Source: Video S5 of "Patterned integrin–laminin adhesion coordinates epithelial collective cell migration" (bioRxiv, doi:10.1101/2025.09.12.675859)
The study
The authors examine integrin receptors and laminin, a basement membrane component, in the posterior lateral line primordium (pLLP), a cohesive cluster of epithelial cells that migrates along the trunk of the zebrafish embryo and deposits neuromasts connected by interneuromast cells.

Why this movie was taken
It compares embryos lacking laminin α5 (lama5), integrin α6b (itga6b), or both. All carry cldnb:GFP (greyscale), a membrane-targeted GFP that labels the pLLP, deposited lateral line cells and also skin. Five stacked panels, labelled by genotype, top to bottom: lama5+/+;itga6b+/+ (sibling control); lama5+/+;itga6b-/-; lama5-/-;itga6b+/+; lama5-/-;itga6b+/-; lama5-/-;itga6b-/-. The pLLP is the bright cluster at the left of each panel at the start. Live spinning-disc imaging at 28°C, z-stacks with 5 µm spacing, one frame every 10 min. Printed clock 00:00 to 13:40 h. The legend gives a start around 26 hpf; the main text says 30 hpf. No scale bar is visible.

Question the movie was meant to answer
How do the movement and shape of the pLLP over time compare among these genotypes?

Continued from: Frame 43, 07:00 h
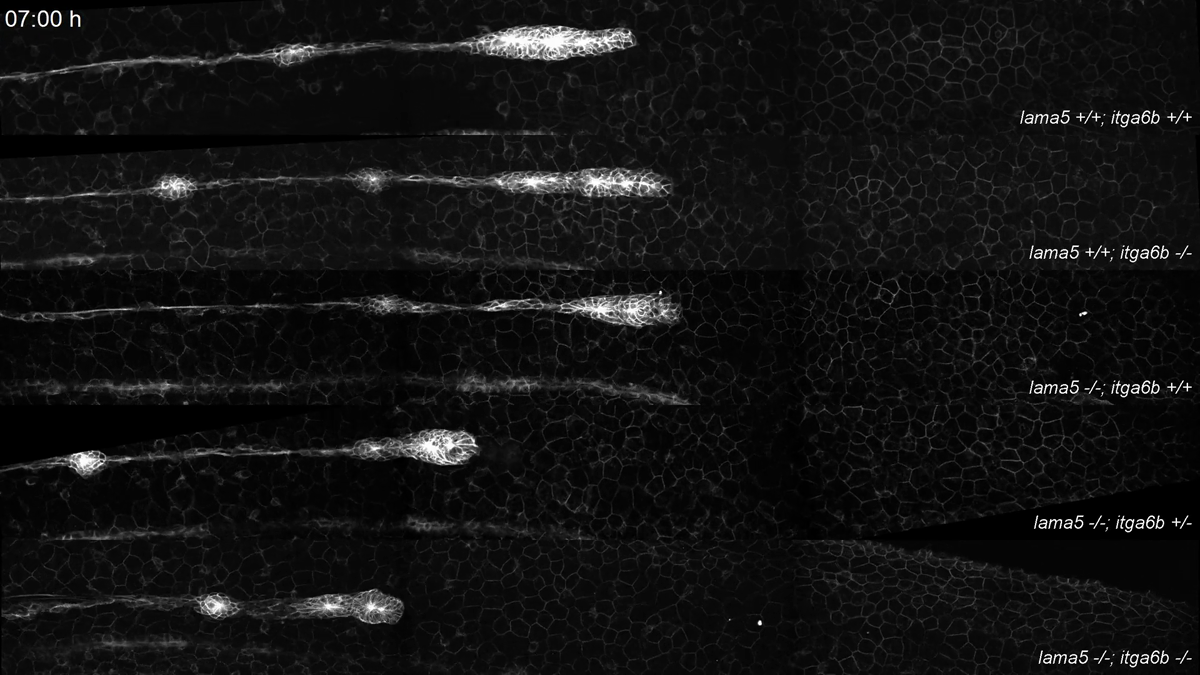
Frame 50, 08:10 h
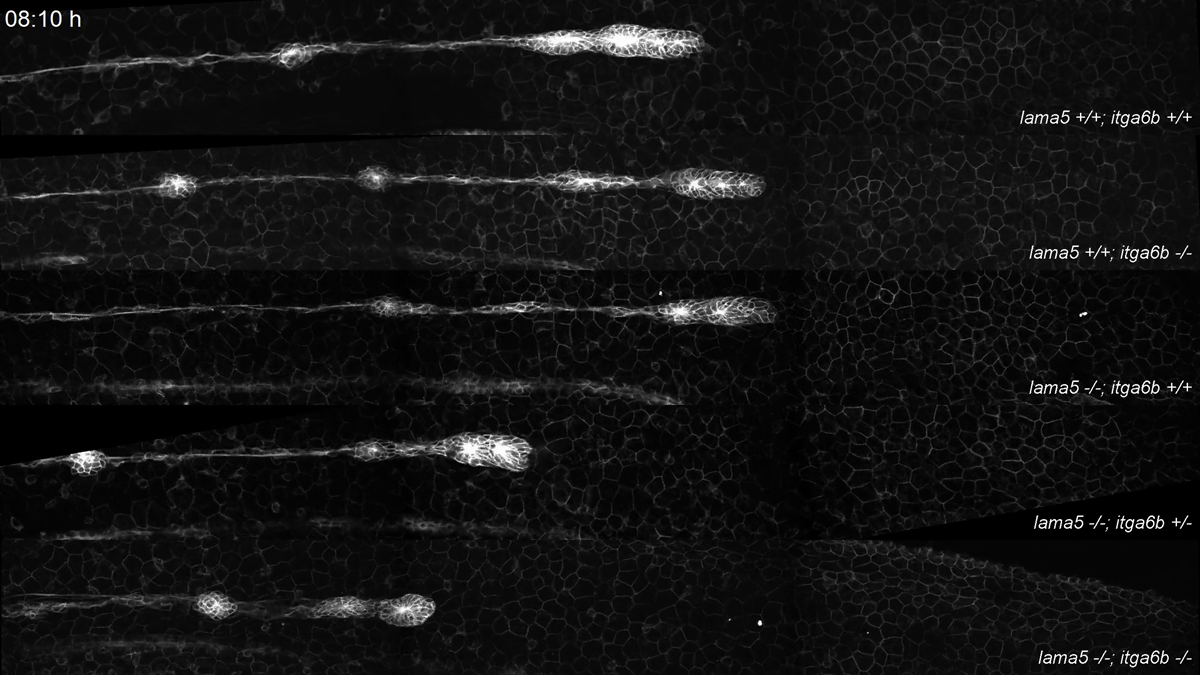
Rosettes continue to separate even where traction is weak. The double mutant's second rosette moves only about half as far as its tip, leaving a small front bulb ahead of a widening neck. If it stops here, it will lie close to the first deposited rosette, as expected if slow migration outpaces release less. Within the front bulb, the two neighbouring apical centres draw together and become one by about 07:40, leaving a single large rosette. In other primordia, slowing the leading cells makes rosettes fuse as the tissue behind catches up (PMC13405218), so a front that fails to stretch away could explain it here. In lama5−/−;itga6b+/−, a second rosette stays in place and compacts while the main body leaves it behind, so it looks deposited.

The itga6b mutant's third rosette now separates clearly, travelling about half as far as its tip. The control's rear rosette begins to narrow away too.

Speeds keep their order. Both single mutants outrun the control by roughly a quarter to two-fifths; relative to them, lama5−/−;itga6b+/− covers nearly 60% and the double mutant over a third. Both slow fronts briefly point and then blunt again, so their leading cells can extend but do not hold a taper. The lama5 mutant's trailing chain stays put, supporting interneuromast identity.

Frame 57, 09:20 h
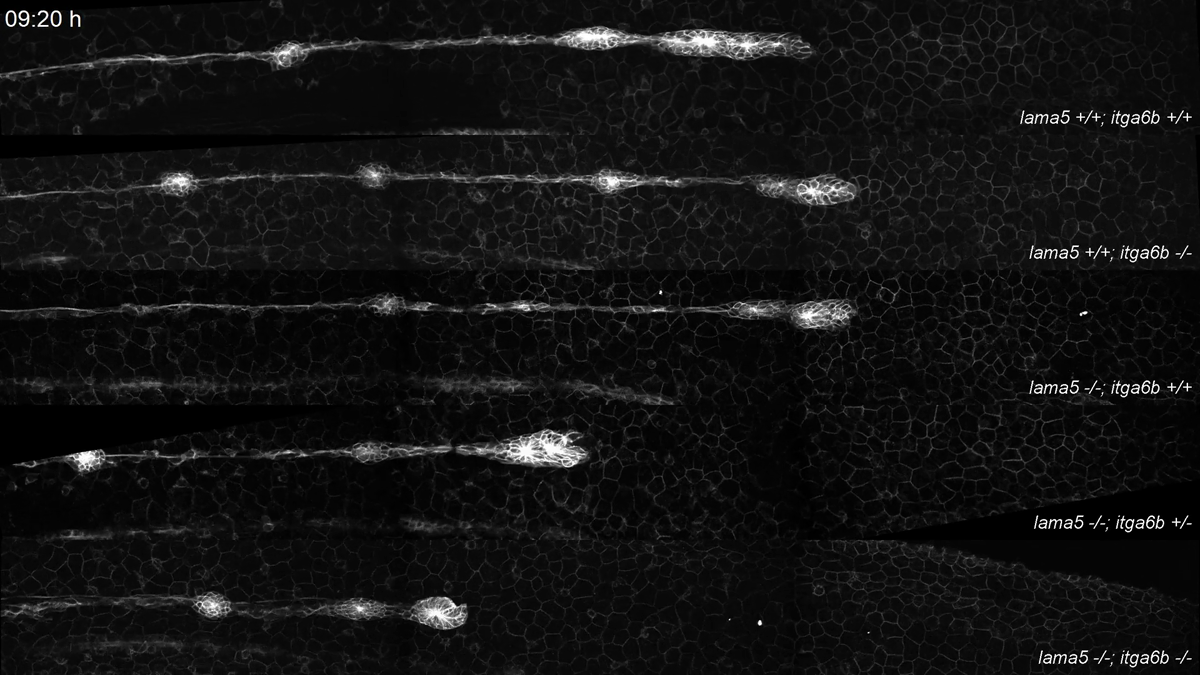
The control primordium's pace is fully restored: its tip now advances furthest, about a tenth more than the itga6b mutant and a quarter more than the lama5 mutant, though it still trails both slightly. Rosette centres in all three move equally far, so the singles' recent lead reflects fluctuating pace, not enhanced migration. Combined loss still limits movement, with lama5−/−;itga6b+/− covering about 55% of the control's distance and the double mutant under a third.

The itga6b mutant's third rosette nearly stops by about 09:00 and compacts, so it is being deposited, while a neck divides its remaining cluster. The lama5 primordium constricts similarly, and the control's rear rosette lags at a third of its tip's speed. The double mutant's second rosette slows further, settling near the first as predicted.

Both slow fronts become ragged at the same stage. The lama5−/−;itga6b+/− bulb spreads into a wedge whose front is notched into two lobes. In the double mutant a small group of leading cells bulges out as a bud by 08:50, and by 09:20 a sharp cleft cuts into one side of the front. Leading cells probably protrude without a common direction, perhaps because poorly anchored extensions pull unevenly; both clusters nevertheless stay together. Another double-mutant embryo in this study also split at its leading edge, so the behaviour recurs.

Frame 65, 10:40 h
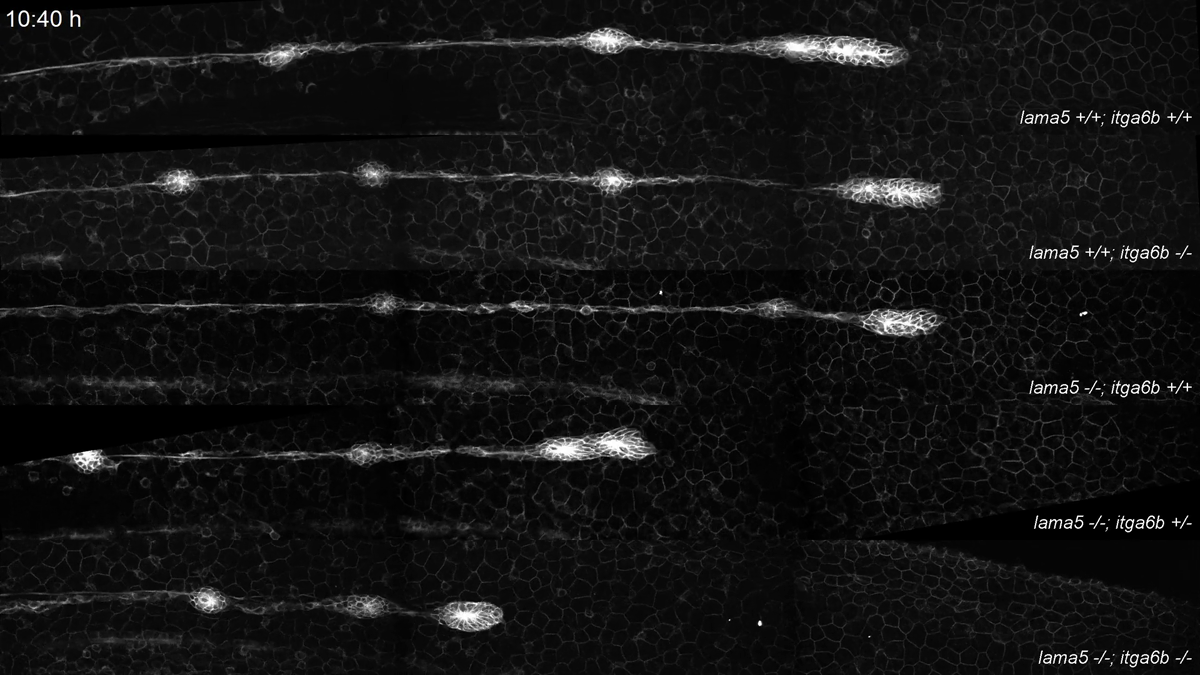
Rosette release now finishes in three embryos, so deposition clearly does not depend on strong traction. The control's rear rosette and the lama5 mutant's both settle between about 09:50 and 10:20, and the main bodies draw out thin strands of cells as they leave. The double mutant's second rosette barely moves and lies close to its first, as expected if release continues while the cluster crawls slowly. Spacing is a weak measure of speed, however, because the faster itga6b mutant also deposits rosettes fairly close together.

The itga6b mutant's neck fills by about 10:00 as the rear cells catch up, so that division was not a release.

Single mutants advance about four-fifths to nine-tenths as far as the control, lama5−/−;itga6b+/− about 60–70% and the double mutant under 40%. Both ragged fronts heal: the lama5−/−;itga6b+/− notch closes by about 09:40 and the double mutant's cleft by 09:50. The former then lengthens around two rosette centres, so its leading cells regain order, probably through intact cell–cell adhesion. The double mutant's small front cluster, now arranged around one large rosette centre, briefly points, then becomes a blunt oval.

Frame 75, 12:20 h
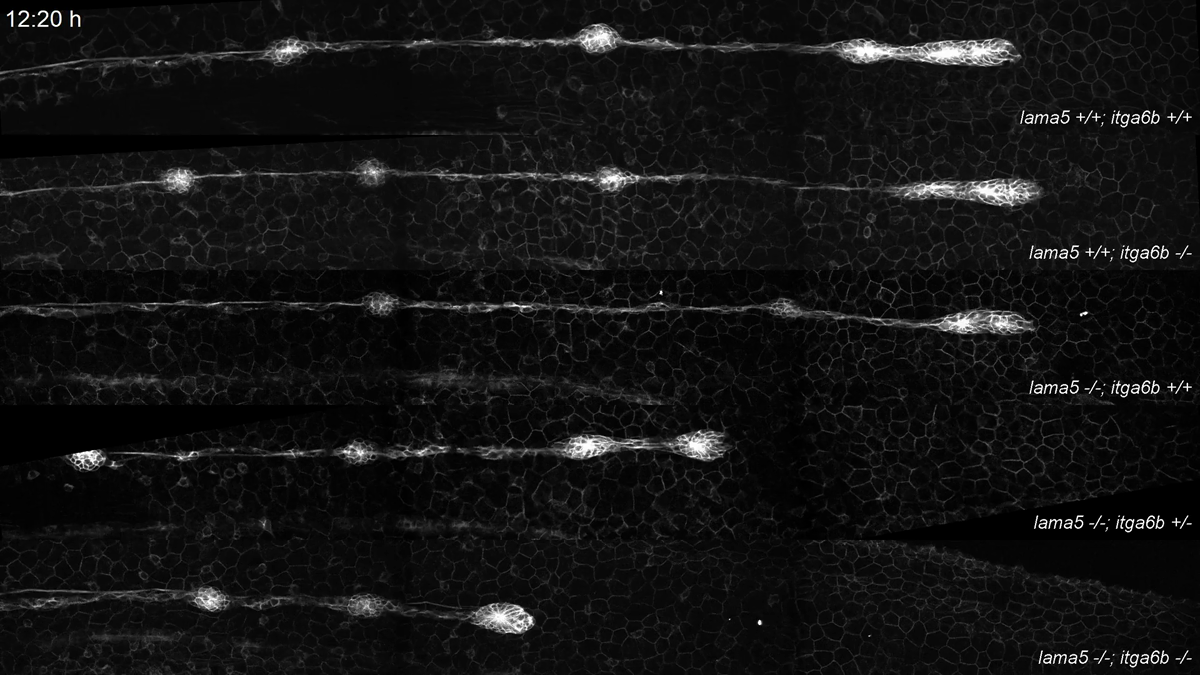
Migration stays slow only when both proteins are reduced. Relative to the control, the itga6b mutant advances about nine-tenths as far, the lama5 mutant just over four-fifths, lama5−/−;itga6b+/− about two-thirds and the double mutant just over a quarter.

The lama5−/−;itga6b+/− primordium now splits: its rear rosette nearly stops by about 11:50 while the front one pulls ahead, stretching the neck between them and rounding into a small bulb. It is probably releasing another proneuromast. The control and itga6b rear rosettes also lag, at about two-thirds of their tips' speed, but remain attached.

Both slow primordia have now been reduced to small front clusters by repeated deposition. Having fewer cells might add to the double mutant's slowness, but it was already slow at full size, and the lama5 single mutant's front cluster covers only slightly more area yet advances almost three times as far. Weak adhesion therefore remains the better explanation.

The lama5 front changes from blunt to wedge-shaped, then lengthens around two rosette centres, so its leading cells still spread and rosettes still organise without laminin α5.

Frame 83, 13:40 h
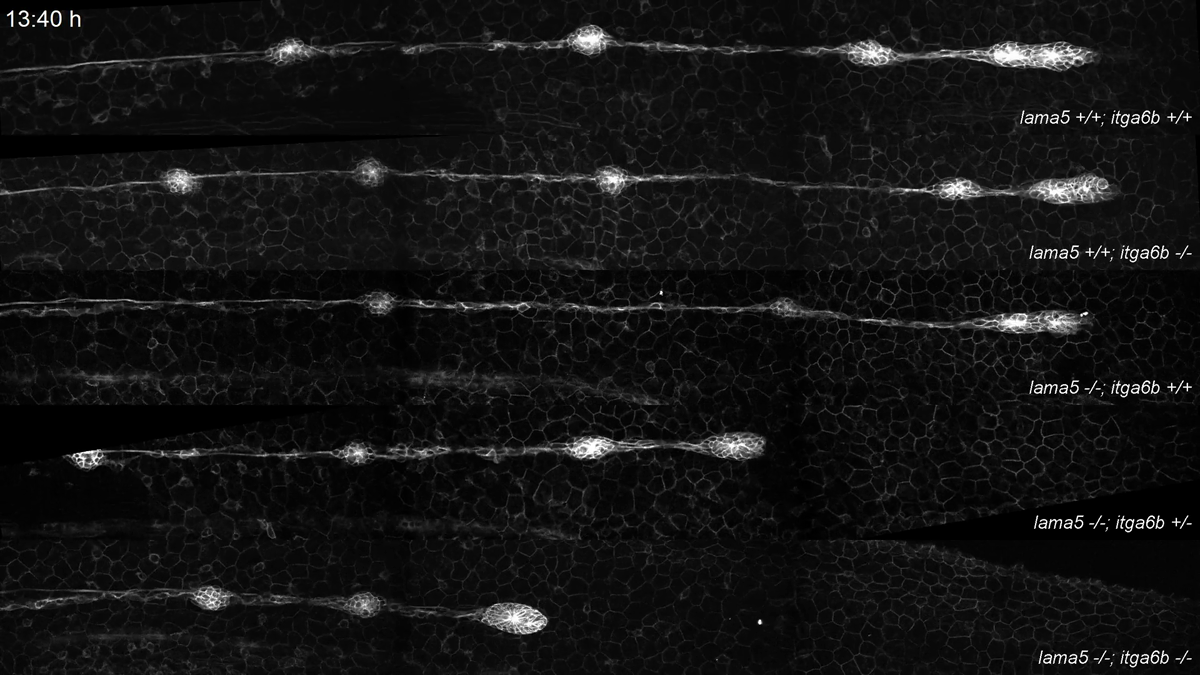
The movie ends with what looks like a synergistic migration defect. Both single-mutant primordia finish alongside the control, the lama5−/−;itga6b+/− one covers about two-thirds of the control's total distance, and the double mutant little more than two-fifths. If integrin α6b served only to grip laminin α5, the double should resemble the lama5 single. Its worse performance suggests that each also works through other partners, probably other laminins and other receptors. This remains one embryo per genotype, and traction is inferred.

Over this interval the itga6b mutant nearly matches the control, the lama5 mutant covers about 70% of that distance, lama5−/−;itga6b+/− about half, and the double under a fifth. The double's tip nearly stalls until about 13:10, then advances as its front cluster stretches into an oval, so it keeps weak motility. Its cluster now covers about the same area as the lama5 single mutant's, which still advances about four times as far, so small size alone does not explain the stall.

The control and itga6b rear rosettes round up and nearly stop by about 12:50–13:00 as their front clusters pull away. The lama5−/−;itga6b+/− rosette also holds still, confirming release.

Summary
The posterior lateral line primordium crawls tailward beneath the skin while rear cells assemble into rosettes and are left behind as proneuromasts joined by thin cell strands. Known work attributes its direction to Cxcl12a; this study tests its grip on laminin. At 00:00 all five primordia were cohesive, contained rosette centres and were probably aligned for display. By 02:20 both single-gene primordia were close to the control, while the combined-loss primordia lagged and were blunt-fronted. The control's tip paused at 04:20–04:40 as its front shortened; its whole body then slowed and thickened from about 05:10 to 07:00 and regained full pace by 09:20. Release began early in lama5−/−;itga6b+/−, which left a nearly stationary rosette by 02:20, and reached the double mutant by about 04:30. In the double mutant's front bulb, two apical centres merged into one by about 07:40. At 08:50–09:20 both combined-loss fronts became ragged or cleft, and both had closed by 09:50. By 13:40 the control and single mutants had travelled similar distances, lama5−/−;itga6b+/− about 65% as far and the double mutant about 43%. Every primordium kept moving, so some traction, probably through other laminins or receptors, survives.

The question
Movement: answered clearly for these embryos. Losing either gene alone barely changes total distance, losing one itga6b copy without laminin α5 slows migration, and losing both slows it most. The frames at 02:20, 06:00, 09:20 and 13:40 show this order. Tip advance over short intervals mixes speed with front shape; rosette centres give the same order more steadily.

Shape: answered partly. Combined-loss primordia are often shorter, rounder or bulbous (02:20, 07:00), sometimes with a split front (09:20), and end as small front clusters, the double mutant's an oval (13:40). However, fronts fluctuate, the lama5 single mutant can be blunt yet fast, and deposition changes cluster size.

One embryo per genotype prevents statistical conclusions, and weak adhesion as the cause is inferred, because neither integrin engagement nor force is shown.

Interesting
1. The double mutant loses pace progressively: its tip covers about 55% of the control's distance up to 06:00, about two-fifths from then to 09:20, and under 30% afterwards; its own hourly advance halves. Too few remaining cells is an unlikely sole cause, because the lama5 single mutant's final front cluster is about as large in area and advances four times as far. Confidence in the slowing is high, in the cause low. Counting cells, and shrinking control primordia by laser ablation, would test this.

2. The double mutant's two front apical centres merge between 07:00 and 07:40. Elsewhere, slowing leading cells fuses rosettes (PMC13405218), so rear cells may be catching up with a front that fails to stretch. Confidence in the merging is moderate, in the cause low, since fusion also occurs at times in control embryos. Cell tracking with an apical marker would test it.

3. Ragged or cleft fronts appear in both combined-loss embryos and close within about an hour. Another double mutant in the study splits at its leading edge and is still split when its movie ends, so recovery is not guaranteed. Cell–cell adhesion may restore order when grip is uneven. Confidence in the recovery here is high, in the mechanism low. Mosaic protrusion imaging combined with partial cadherin reduction would test it.

4. The lama5 single mutant settles only two small rosettes in view, against three in the control and four in the itga6b mutant, with elongated cells between them. Laminin α5 might influence how many cells join a rosette or when it is released. Confidence is low with one embryo. Neuromast and cell counts across siblings, with rosette and proliferation markers, would test it.

